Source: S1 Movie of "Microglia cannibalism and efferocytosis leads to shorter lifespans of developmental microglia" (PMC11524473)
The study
The authors use transgenic zebrafish larvae, 3 to 7 days post fertilization (dpf), to follow individual microglia, the resident phagocytes of the brain, by time-lapse imaging and photoconversion, and ask what becomes of each cell during brain development.

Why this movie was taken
It is part of the basic description of microglia in the intact brain, with no injury or drug treatment mentioned. The animal is Tg(pu1:GFP) (pu1:Gal4-UAS:GFP), which labels microglia with cytosolic GFP, shown in grey on black; other cells are unlabelled. The paper calls GFP-negative inclusions completely contained within a microglia "vacuoles". Single panel, spinning disk confocal; larvae were anaesthetised and mounted dorsally in agarose. Imaging started at 4 dpf, one time point every 5 min, from a 24-h time lapse; the printed clock (read as h:min) runs from 00:00 to 11:10. Scale bar 10 µm. Whether frames are single planes or projections is not stated.

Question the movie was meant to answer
What happens to individual microglia, in shape, position and GFP signal, over several hours in the intact brain?

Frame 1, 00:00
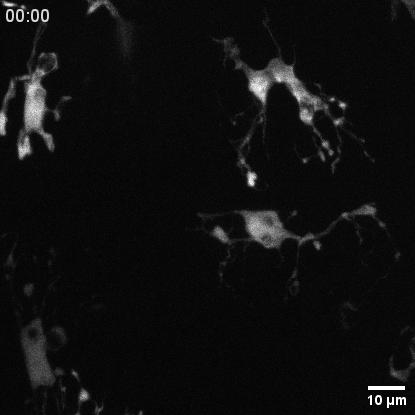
Microglia are the brain's resident phagocytes, and at 4 dpf they share this tissue with unlabelled neurons and progenitors, some of which die as normal development prunes excess cells. In zebrafish, earlier work shows that macrophage precursors colonise the brain from about 2.5 dpf, drawn largely by neuronal apoptosis. They then probe their surroundings with thin actin filopodia and thicker branches that also contain microtubules; the thicker branches can wrap dying cells in phagocytic cups at their tips (PMC9674339), and the catch is digested in phagolysosomes. Because pu1-driven GFP fills the cytosol, it reports cell shape, and engulfed material appears as a dark vacuole. The recording asks what becomes of each cell over hours: whether it stays, moves, divides, fuses, dies or is itself cleared.

At the start the microglia are intact, well spaced and apparently active. The central cell holds dark inclusions in a body about 10 µm across and sends out long, fine branches, so it probably combines digestion with surveillance. Its neighbour has two broad lobes joined by a bridge, which could be one stretched cell or two in contact; one frame cannot decide. The cells on the opposite side are stouter, with rings of cytoplasm at or beside their bodies that look like phagocytic cups or vacuoles. The dimmer cell may express less GFP or lie out of focus.

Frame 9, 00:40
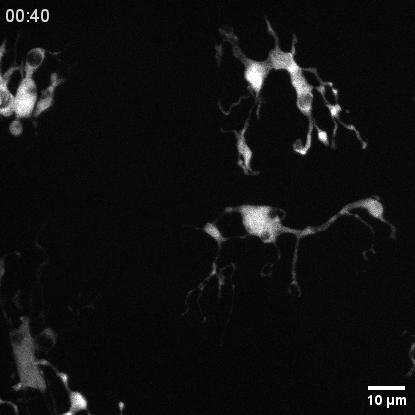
The microglia keep their bodies nearly in place while rebuilding their branches within minutes, as expected of surveying cells that assemble and dismantle actin at their tips. The central cell grows a fan of fine twigs from the swelling beside its body, and its long opposite branch thickens toward a widening end, probably as cytoplasm flows in. Several of its tips end in small rings, consistent with cups closing around targets.

In the two-lobed neighbour, the bridge persists. One arm now encloses a sharply outlined dark vacuole, and the branch below it curls into a hook over about 20 minutes, probably an early phagocytic cup whose target is invisible. The stouter cell across the field withdraws its lower feet and rounds up, while its stalked ring becomes a clear sphere, which supports the earlier reading of uptake at branch ends. The dim cell barely changes. Greater GFP brightness in the central cell could reflect cytoplasm redistribution or focus.

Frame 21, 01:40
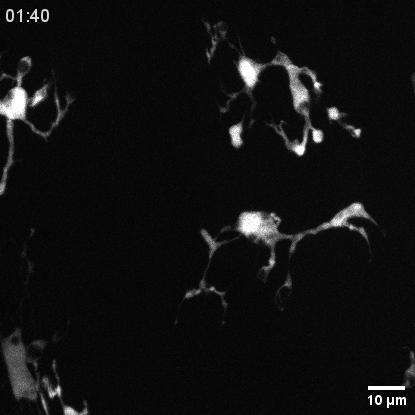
The two-lobed microglia is pulling its outer branches into compact, GFP-rich bodies while the links to the lobes thin. The separate-looking piece below one lobe shortens and rounds by about 01:20, and the branched arm on the far side becomes two beads with no visible connection by 01:40. This could be ordinary retraction with threads too thin or out of plane to see, or early fragmentation of a stressed cell. The bridge persists, and the hook fills in and sprouts twigs, so it may have been a probing tip rather than a successful phagocytic cup.

The central cell gathers GFP-rich cytoplasm to one side of its body, leaving a dimmer, vacuolated side, and merges its twig fan into a sparser fork. Its ring-ended branches persist. The stouter cell shows the opposite change from its earlier rounding: one long process appears by 01:20 and a branched one between 01:30 and 01:40, consistent with rapid extension or entry into focus. In other work, thick branches of zebrafish microglia contain microtubules as well as actin (PMC9674339), so either cytoskeleton could drive it.

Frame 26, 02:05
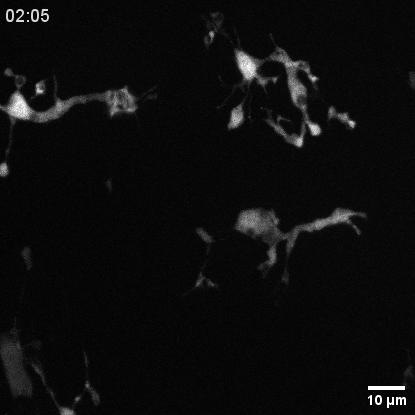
The stouter microglia strikes out at a distant target and probably engulfs it. Its branched process shoots forward by about 15-20 µm between 01:45 and 01:50. By 01:55 the tip has opened into a ring several micrometres wide, and by 02:05 that has become a GFP-lined mesh around dark spaces, with fine twigs beyond. This sequence fits a phagocytic cup closing on an unlabelled dying cell, though the target is invisible and closure is unproven. The shaft thickens as its opposite process thins to a thread ending in a bead, so cytoplasm is probably being redirected toward the catch. The earlier stalked sphere shrinks toward the body.

In the two-lobed microglia, the isolated pieces look less like fragments than I suggested: the rounded one regains a tapered point toward its lobe, and the two beads become one branched piece. The bright lobe also sprouts a branch below the bridge.

The central cell keeps its main branches but dims; neighbours dim too, so focus drift may contribute.

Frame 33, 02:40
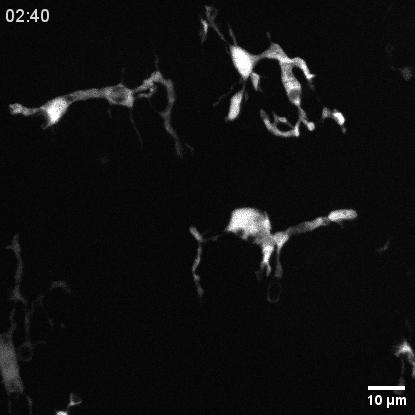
The stouter microglia is now moving its whole body toward the site of its probable catch. The body advances about 10 µm in 35 minutes, at a fairly steady pace, while the swelling at the catch barely moves. The trailing thread and bead are drawn in, leaving a short tail, so this is probably actomyosin pulling the body along an anchored branch. The mesh has consolidated into one dark, GFP-lined vacuole about 4 µm wide, which strengthens the case for engulfment. The cell is already searching further: a new process extends beyond the vacuole and bends into a long arc by 02:35.

The central cell stays put, trading its distal fork for a blunt, GFP-rich end, while a lower branch opens a thin-walled ring by 02:35, perhaps a new cup. The two-lobed microglia keeps its bridge and vacuole, and its lower hook smooths into a curve.

All cells dim together and then recover, so the dimming noted earlier was probably optical rather than GFP loss.

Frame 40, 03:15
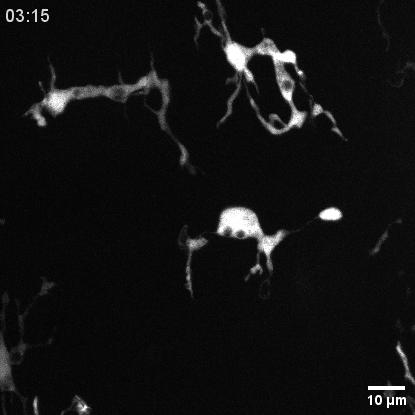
The central microglia is emptying its long branch into a compact swelling that may be separating. The branch end rounds into a smooth, GFP-rich ovoid about 6 µm long, the shaft tapers from 02:50, and between 03:10 and 03:15 it collapses to a thread. Cytoplasm is probably draining toward both ends, leaving either a retracting tip or a fragment about to detach; the thread means it is not yet free. Its body grows smoother with small vacuoles, while the thin ring below fades without becoming a clear vacuole, weakening the cup reading.

In the two-lobed microglia, the isolated pieces stretch back into slender branches leading toward the lobes, so my fragmentation idea now looks wrong. The hook and a branch from the bright lobe meet by 03:15, closing a loop, though contact does not prove continuity.

The stouter microglia stops advancing: its body-to-vacuole distance holds while its front process straightens and lengthens and its rear sprouts new protrusions, so it is probably surveying again.

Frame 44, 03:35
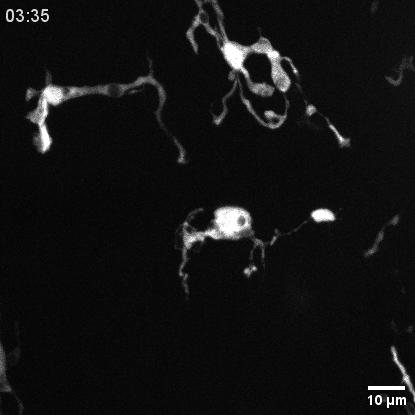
The microglia keep shifting cytoplasm among their branches while their bodies hold station. The central cell drains the swelling on one flank by about 03:30 as its opposite branch thickens and curls up a thin new process, so volume is probably being redirected. Its GFP-rich ovoid stays compact and at a similar distance from the body. The thread nearly disappears at 03:25 but is kinked and continuous again by 03:35, so detachment has not happened, and the gap was probably too faint or out of plane to see.

In the two-lobed microglia, a short stub from the bright lobe reaches across to the vacuolated arm at 03:30 and swells into a thick process within five minutes. That arm's foot empties to a strand, which still closes the loop, and its vacuole becomes indistinct, through digestion, movement or focus.

The stouter cell extends a bulky, bright-ended rear process about 15 µm long while its front shaft thins. Its vacuole remains, so it is probably searching in a new direction while still holding its cargo.

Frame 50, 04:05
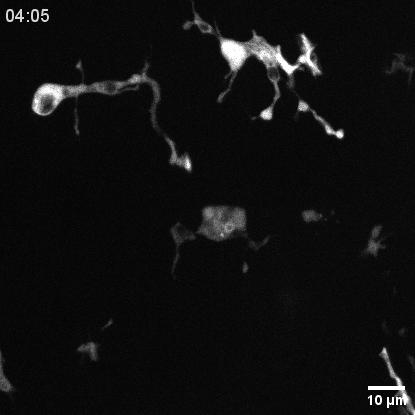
The central microglia has abruptly lost most of its cytosolic GFP and is probably dying. Through 03:50 it stays bright, though its inclusions rearrange around a bright globule. By 03:55 the thread to the ovoid has broken and the ovoid dims; by 04:05 the body is a faint, blocky, granular mass and its branches have faded too. Neighbours stay bright, arguing against a general imaging fault, although local movement out of focus remains possible. Loss this fast without fragmentation of the body suggests a leaky membrane, as in lytic death, more than classical apoptosis; the earlier ovoid may have been an early sign of failure rather than surveying.

The stouter microglia gathers its ruffling rear into a rounded GFP rim around a dark space about 5 µm wide by 04:05, probably new uptake, while its front tip enlarges.

The two-lobed cell's loop opens at 04:05, so that contact was temporary. Its arm still holds a vacuole, and a broad branched process expands on the far side.

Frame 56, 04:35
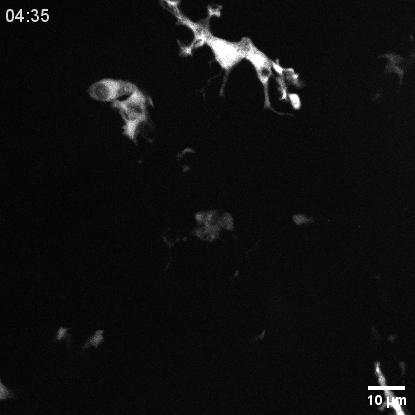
The central microglia is very probably dead, and the stouter microglia has made its first approach to the remains. The GFP-poor body stays faint and breaks into a lumpy, granular mass as its branches fade to traces. Half an hour without recovery beside bright neighbours makes a focus artefact unlikely and fits lysis.

The stouter cell extends its front process by about 10 µm to within a few micrometres of the body by 04:15, then withdraws it from 04:20. It could have been sensing released signals such as nucleotides, but its path may be coincidental, and no uptake is visible. As the process shortens, the cell body moves about 15 µm toward the former bend. By 04:35 the cell is compact around several dark vacuoles, so it probably pulled its earlier cargo together.

The two-lobed microglia forms another transient loop, open again by 04:30, and keeps its small vacuole. It holds a smooth, GFP-rich globule on a fine strand from 04:15. A separate bright fragment appears at 04:25 and is gone by 04:35; its origin is unclear.

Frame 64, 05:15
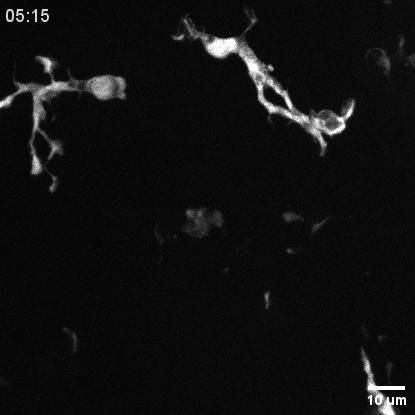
The stouter microglia makes a second approach to the dead cell's remains and again withdraws without visible uptake. It is compact at 04:40, but by 04:50 it has extended a branched process. By 05:00 this is almost 30 µm long, with a swollen, GFP-rich tip a few micrometres from the remains. The repeat makes a local cue, such as debris-derived signals, more plausible than coincidence. From 04:50 it also grows the opposite way, and by 05:10 that arm dominates while the first has largely retracted, so the two fronts probably compete for cytoplasm and actin. The remains and nearby ovoid stay faint and little changed.

The two-lobed microglia lengthens its vacuolated arm, and the globule is no longer separate by 04:50, probably drawn into it. Thin cups at its tips change within minutes, then a GFP-rimmed sphere 6-7 µm wide appears by 05:10 and persists, probably a newly engulfed target. The lobes now form one continuous trunk, favouring a single stretched cell.

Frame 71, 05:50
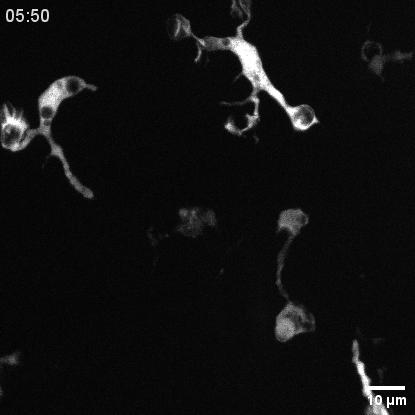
A further microglia has reached the dead cell's debris and is probably engulfing the ovoid. A transient crescent touches the ovoid at 05:20, perhaps an early contact. From 05:25 a ring and separate-looking pieces appear below it, joining by 05:40 into a vacuolated swelling with an upward branch, so this microglia was probably arriving from another depth. By 05:45 the branch tip hooks around the ovoid, and by 05:50 a GFP-rich mass about 8 µm wide occupies its place on a long stalk. This resembles a closing cup, though closure is unproven. The lumpy main remains persist.

The stouter microglia makes a third approach, almost touching the remains at 05:40, then pulls back by 05:50 as its opposite arm forms a fingered cup. The repeated withdrawals suggest it senses the debris without committing to it.

The two-lobed microglia throws out short-lived cups around its sphere and retracts most of them, yet keeps the sphere, which strengthens the uptake reading. Its bright lobe's cytoplasm shifts into the trunk, further favouring one cell.

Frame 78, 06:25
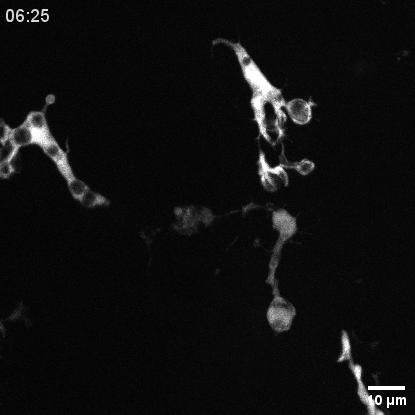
The dead cell's remains are now touched by the newly arrived microglia, which sends a fine process toward them from 06:00. This process shortens, then regrows, reaching their edge by 06:20-06:25. Contact looks likely, but the granular mass stays the same size, so no uptake is visible there. The newcomer's advanced end loses its dark hollow and becomes a smooth, GFP-filled body with fine filopodia. The small ovoid fragment can no longer be told apart inside or beneath it, so this end may have closed around the fragment or may simply be covering it.

The stouter microglia extends a fourth time, but its thin-walled cup opens about 10 µm short of the remains at 06:10. The shaft thickens as cytoplasm flows in, and by 06:25 two dark vacuoles lie near its end, probably new cargo from elsewhere.

The two-lobed microglia, now one trunk, becomes polarised: it retracts its far branches into a tail, shifts forward, and advances a fingered cup to within several micrometres of the newcomer. It still carries its sphere, on a shorter stalk.

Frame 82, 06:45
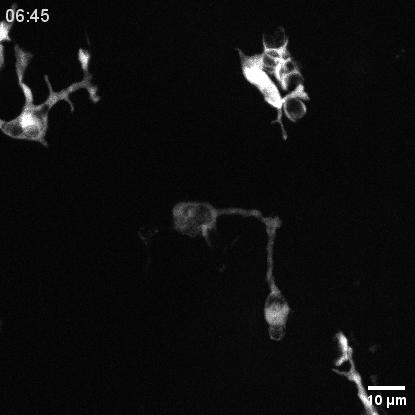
The newly arrived microglia is probably engulfing the dead microglia's main remains, a cell of its own kind. Its process thickens steadily after 06:25 and stays joined to the granular mass. By 06:40 a thin GFP-lined rim about 6-7 µm across surrounds the near side, and by 06:45 it extends around most of the 11 µm mass. This fits a phagocytic cup whose actin-driven edge spreads over the target in about 10 minutes, though closure is unproven. The smooth body at its elbow shrinks to a small junction as the arm thickens, so its cytoplasm is probably feeding the cup. A ring on a side branch below the remains at 06:30 is withdrawn by 06:40, perhaps a failed cup.

The other two microglia turn away. The stouter cell retracts its arm and builds branches on its opposite side; the formerly two-lobed cell withdraws its fingered cup, keeps its sphere, and forms a cluster of GFP-lined chambers along its flank from 06:40.

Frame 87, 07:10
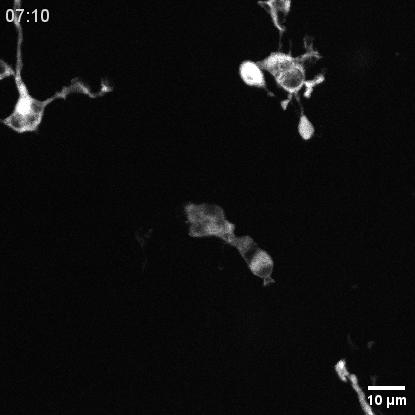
The newly arrived microglia loses its first grip on the dead microglia's main remains, then returns by a shorter route and brings its body along. The rim breaks up by 06:50, the arm thins, and by 07:00 a gap separates its hooked tip from the granular mass, so the cup I described at 06:45 did not complete engulfment. The small ovoid fared differently: when the newcomer's elbow withdraws from its site, by 06:55, only background is left there, so the newcomer probably engulfed this fragment or carried it off. By 07:05 a thicker arm meets the main mass again. The body advances about 10 µm between 07:00 and 07:10, probably by actomyosin contraction along the attached arm, and GFP rises along the contact side. This could be cytoplasm spreading over the remains, but internalisation is unproven.

The formerly two-lobed microglia compacts its chambers around a large vacuole about 7 µm wide. Its stalked sphere is no longer separate, and was probably drawn in. GFP-rich cytoplasm rounds into a smooth ovoid on its flank, while a stalked ring fills in by 07:10. The stouter cell keeps its vacuoles and makes brief cups.

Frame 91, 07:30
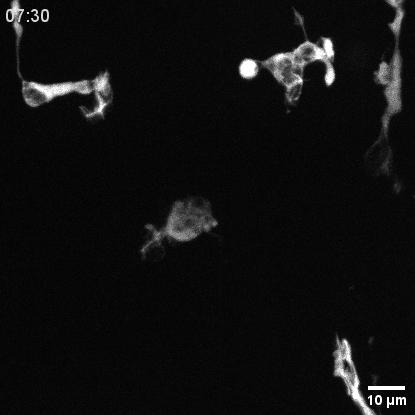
The newly arrived microglia has pulled its body onto the dead microglia's remains and is now probably engulfing most of them. It covers about 15 µm between 07:10 and 07:20, merging in outline with the granular mass. At 07:15-07:20 a cup and then a spread process reach the faint branch remnant that the dead cell left to one side, and from 07:25 that remnant is no longer visible, so the newcomer is probably gathering outlying scraps as well. By 07:30 cell and mass form one rounded body about 13 µm across, with a GFP-richer rim along one side, a granular interior and new branches ending in a thin ring beyond it. Cytoplasm on the far side supports wrapping, though complete internalisation is unproven.

The stouter microglia pours its cytoplasm into its branched arm by 07:30, leaving a vacuolated rear, so it is probably starting to move that way. The formerly two-lobed cell builds cups around dark spaces and keeps several vacuoles. Its ovoid rounds into a GFP-dense sphere on a fine thread, recalling the central cell's bead before death, but similar beads here have been reabsorbed. Another microglia enters at that cell's side, its cupped front advancing about 20 µm in five minutes.

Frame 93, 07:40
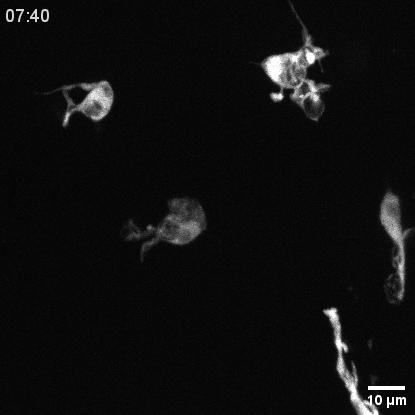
The newly arrived microglia is probably still spreading over the dead microglia's remains, so engulfment was less advanced at 07:30 than the single outline suggested. By 07:35 a smooth, GFP-rich lobe lies beside a lumpy, dimmer mass with a fringed edge. By 07:40 cytoplasm sweeps around the far side in a smooth curve, strengthening the case for wrapping. A notch remains, and closure is unproven.

The formerly two-lobed microglia reabsorbs its GFP-dense sphere as the thread widens into a broad neck by 07:35, which argues against a death-related bead. Its hanging branch forms a crescent around a dark space, and by 07:40 a thin-walled chamber lies there, probably a cup closing.

The stouter microglia moves its vacuole about 16 µm into its former arm, trailing thin branches. The entering microglia migrates fastest: its ring-ended front advances about 35 µm in ten minutes, then its rear snaps forward, consistent with protrusion followed by actomyosin contraction.

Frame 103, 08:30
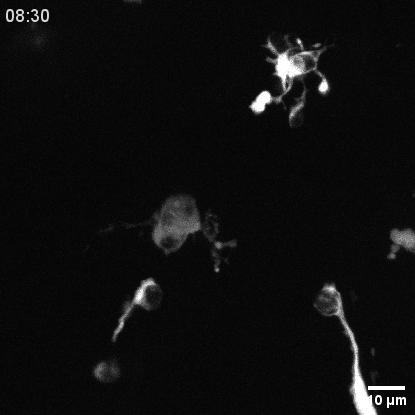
The newly arrived microglia now probably holds most of the dead microglia's remains, but it is no longer alone. The mass is lumpy and partly split at 07:55-08:15, a smoother GFP-rich lobe with a vacuole beside a granular, dimmer one. A second dim microglia sends a process into view by 08:00 and brings in its body from 08:05. It touches the mass through a thick process at 08:20 and by 08:25 lies as a tapered lobe against its flank. By 08:30 the notch has closed, leaving one outline about 16 µm long, with a clear vacuole and fine threads. The second cell has therefore probably moved onto the mass, perhaps to share the remains; fusion or a change of depth remains possible. The bright vacuolated cell below is a different microglia, because it is already present at 08:25 while the second cell is still visible.

The formerly two-lobed microglia extends a process over 25 µm long by 07:55, carrying dark pockets that are probably cargo. Its tip becomes a GFP-rich bulb by 08:15, and the process shortens below 10 µm within five minutes. New GFP-dense globules hang on threads; earlier ones were reabsorbed, so they need not mean death.

The entering microglia withdraws its ring-ended front. A bright neighbour regrows its process almost 20 µm in ten minutes, ending around a sphere 6-7 µm wide, possibly uptake. The stouter microglia rounds, dims and disappears by 08:00, probably leaving the imaged depth.

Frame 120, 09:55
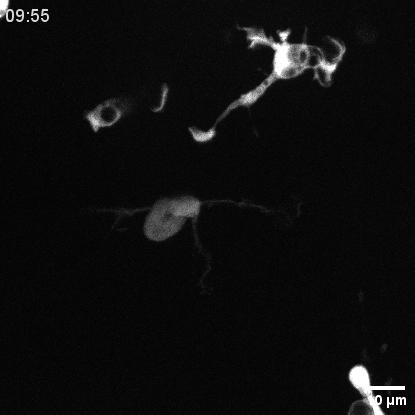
Two living microglia probably now share the site of the dead cell's remains, pressed so closely that they resemble one body about 16 µm long. The mass smooths by 09:00, but a boundary between a GFP-richer lobe and a dimmer one shows at 09:10-09:20 and is sharp again at 09:45-09:50. This fits the microglia that joined around 08:20 still lying against the first, although two lobes of one cell remain possible. Fine branches reach more than 20 µm by 09:25, shorten, then regrow by 09:55, so at least one cell is surveying. No separate granular debris remains. That fits internalisation, but digestion is not visible here and the holder cannot be identified.

The vacuolated cell below sends a thick process to the mass at 08:35-08:40, withdraws it by 08:45, and leaves at the field edge by 09:20; it may have tested the same site or merely crossed it at another depth.

The bright neighbour's sphere was probably not retained: its cup opens into a hook as other tips advance. The process withdraws more than 40 µm by 09:00, then regrows with a new cup at 09:20. The formerly two-lobed microglia loses its GFP-dense globules by 08:45, probably by reabsorption, and keeps a vacuolated body while cycling branches and cups. Another microglia arrives from 09:10, packed with vacuoles by 09:20; by 09:55 only part of it remains, probably because it changed depth.

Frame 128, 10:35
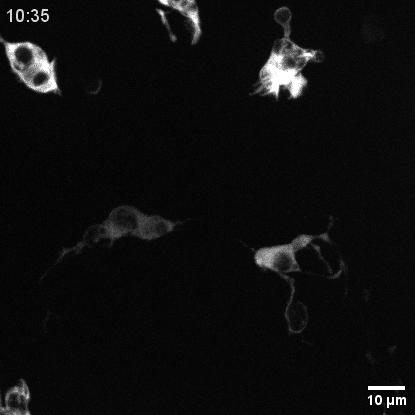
The two pressed microglia part. By 10:05-10:10 a rounded, GFP-richer lobe and a longer, dimmer one meet at a narrow waist, and at 10:15 a sharp boundary divides them. By 10:20 the brighter cell has moved into the position of its own branch, with a ring at its leading end, while the dimmer cell stays behind. The arrival of a second microglia around 08:20 makes two closely apposed cells the simplest reading. Division is an alternative, but unequal GFP and no clear mitotic rounding make it less likely.

Both cells survive and keep probing. The departing cell holds a dark vacuole by 10:30 and forms a thin-walled stalked ring by 10:35. The other shows a round, dimmer area about 8 µm wide, which could be cargo or its nucleus, so which cell carries the dead microglia's remains is uncertain.

The bright, vacuolated neighbour withdraws its long process by 10:10, then cycles through cups and a fingered front, while a microglia carrying two vacuoles arrives from 10:25-10:30.

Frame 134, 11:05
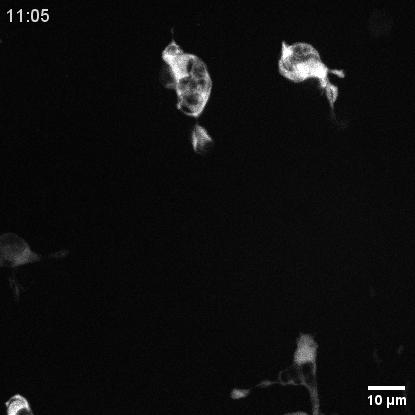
The two microglia that parted are now migrating away from each other as independent, healthy-looking cells, which supports their having been two cells in close contact. The brighter cell streams its body along the branch that ended in the stalked ring, elongates around dark vacuoles by 10:45, and travels about 25 µm in all. By 11:05 its GFP-rich rear trails thin-walled chambers and forked processes that probe ahead. The dimmer cell moves about 30 µm the opposite way. Protrusion followed by actomyosin contraction would explain both paths. Neither cell shows sudden GFP loss, so whichever took up the dead microglia's remains has apparently survived so far.

Another microglia sends cupped processes in first, then brings in its body by 11:00-11:05, packed with several vacuoles and still searching ahead. Carrying cargo therefore does not prevent migration. The bright neighbour holds its vacuolated body in place while replacing arms every five to ten minutes. The two-vacuole microglia probably leaves the field by 11:00.

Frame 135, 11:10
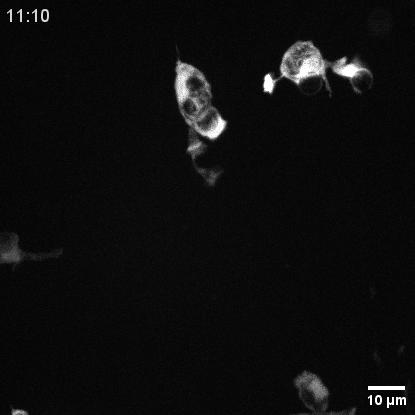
At 11:10 the microglia are still hunting and carrying cargo, with no further sudden GFP loss. The vacuole-packed microglia advances about 7 µm in five minutes behind a front process that lengthens and forks. It keeps several dark inclusions, one now bulging from its side under a GFP-rich cap, probably cytoplasm pushed aside by cargo or gathered for protrusion.

The bright neighbour holds its body in place but replaces its arms with two thin-walled rings, each about 6 µm wide, one against the body and one at a branch tip. Both could be new phagocytic cups, though many here have reopened. Its new GFP-dense bead on a thread resembles the dead cell's bead, but others were reabsorbed.

The brighter of the parted cells pulls its rear forward about 10 µm, replacing its chambered front with a compact body around a dark vacuole, as contraction following protrusion would do. The dimmer one lies at the field edge. Over 11 hours, one microglia probably died and was probably cleared by its own kind, while its neighbours moved, searched and fed.

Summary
Microglia patrol the developing brain by extending fine filopodia and thicker branches, testing targets with short-lived cups, and moving cytoplasm or the whole body toward some of them. From 01:45 to 02:40, the stouter microglia shot out a process, probably engulfed an unlabelled target at its tip, and moved its body toward the catch. The central microglia rounded a branch end into a GFP-rich ovoid, joined only by a thread at 03:15, then lost most of its GFP between 03:50 and 04:05, leaving granular remains. It very probably died with a leaky membrane. The stouter cell repeatedly approached the remains and withdrew. Another microglia covered the ovoid by 05:50, and nothing was left at that site by 06:55. The same cell lost its first grip on the main remains at 06:45-07:00, returned, and was wrapping them by 07:40. A second microglia pressed against the mass at 08:20-08:25. Separate debris was gone by 09:00, so clearance was probably complete. Two lobes of unequal GFP stayed in contact until two cells parted at 10:15-10:20. At 11:10, vacuole-laden cells were still moving and probing.

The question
Individual microglia follow different courses. Most rebuild branches within minutes, alternate between staying and migrating, and carry vacuoles while their GFP persists. One cell abruptly loses GFP and stays as granular remains, which one or two other microglia probably engulf. The movie answers the question partly. Shape and position changes are clear at 00:00, 03:15, 05:50 and 11:10; death is well supported at 03:50-04:35, because neighbours stay bright; removal of the ovoid is supported by its empty site at 06:55, and wrapping of the main mass by 07:10-08:30. Complete internalisation and digestion are inferred, and the second cell's arrival and the 10:15 separation leave the final holder of the remains uncertain. Cells that disappear may simply have changed depth. One death cannot show how common this fate is.

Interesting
1. The central cell's ovoid rounded up about an hour before its GFP loss, and dimmed slightly before the body did. It could mark early failure of membrane or cytoskeleton, but similar beads elsewhere were reabsorbed, so confidence is low. Imaging a membrane marker, calcium and a membrane-impermeant dye across many beads would test whether any predict death.

2. The stouter microglia came within about 2-3 µm of the remains three times without visible uptake, whereas the newcomer committed. The cells may share a debris cue but differ in cargo load or receptors. The repeats are clear; the cause is a guess. Laser-killing single microglia, with P2Y12 or phosphatidylserine recognition blocked and neighbours' cargo counted, would test this.

3. The small ovoid was covered within two hours and then gone, but the main remains waited about two and a half hours for a first large cup, which failed, and three for lasting contact. Large or lysed targets may be hard to grip, or may display eat-me signals late. The delay is clear here, but its generality is unknown. Annexin V and lysosomal reporters, with photoconverted donor cells, could time exposure, uptake and digestion, and identify the final holder.

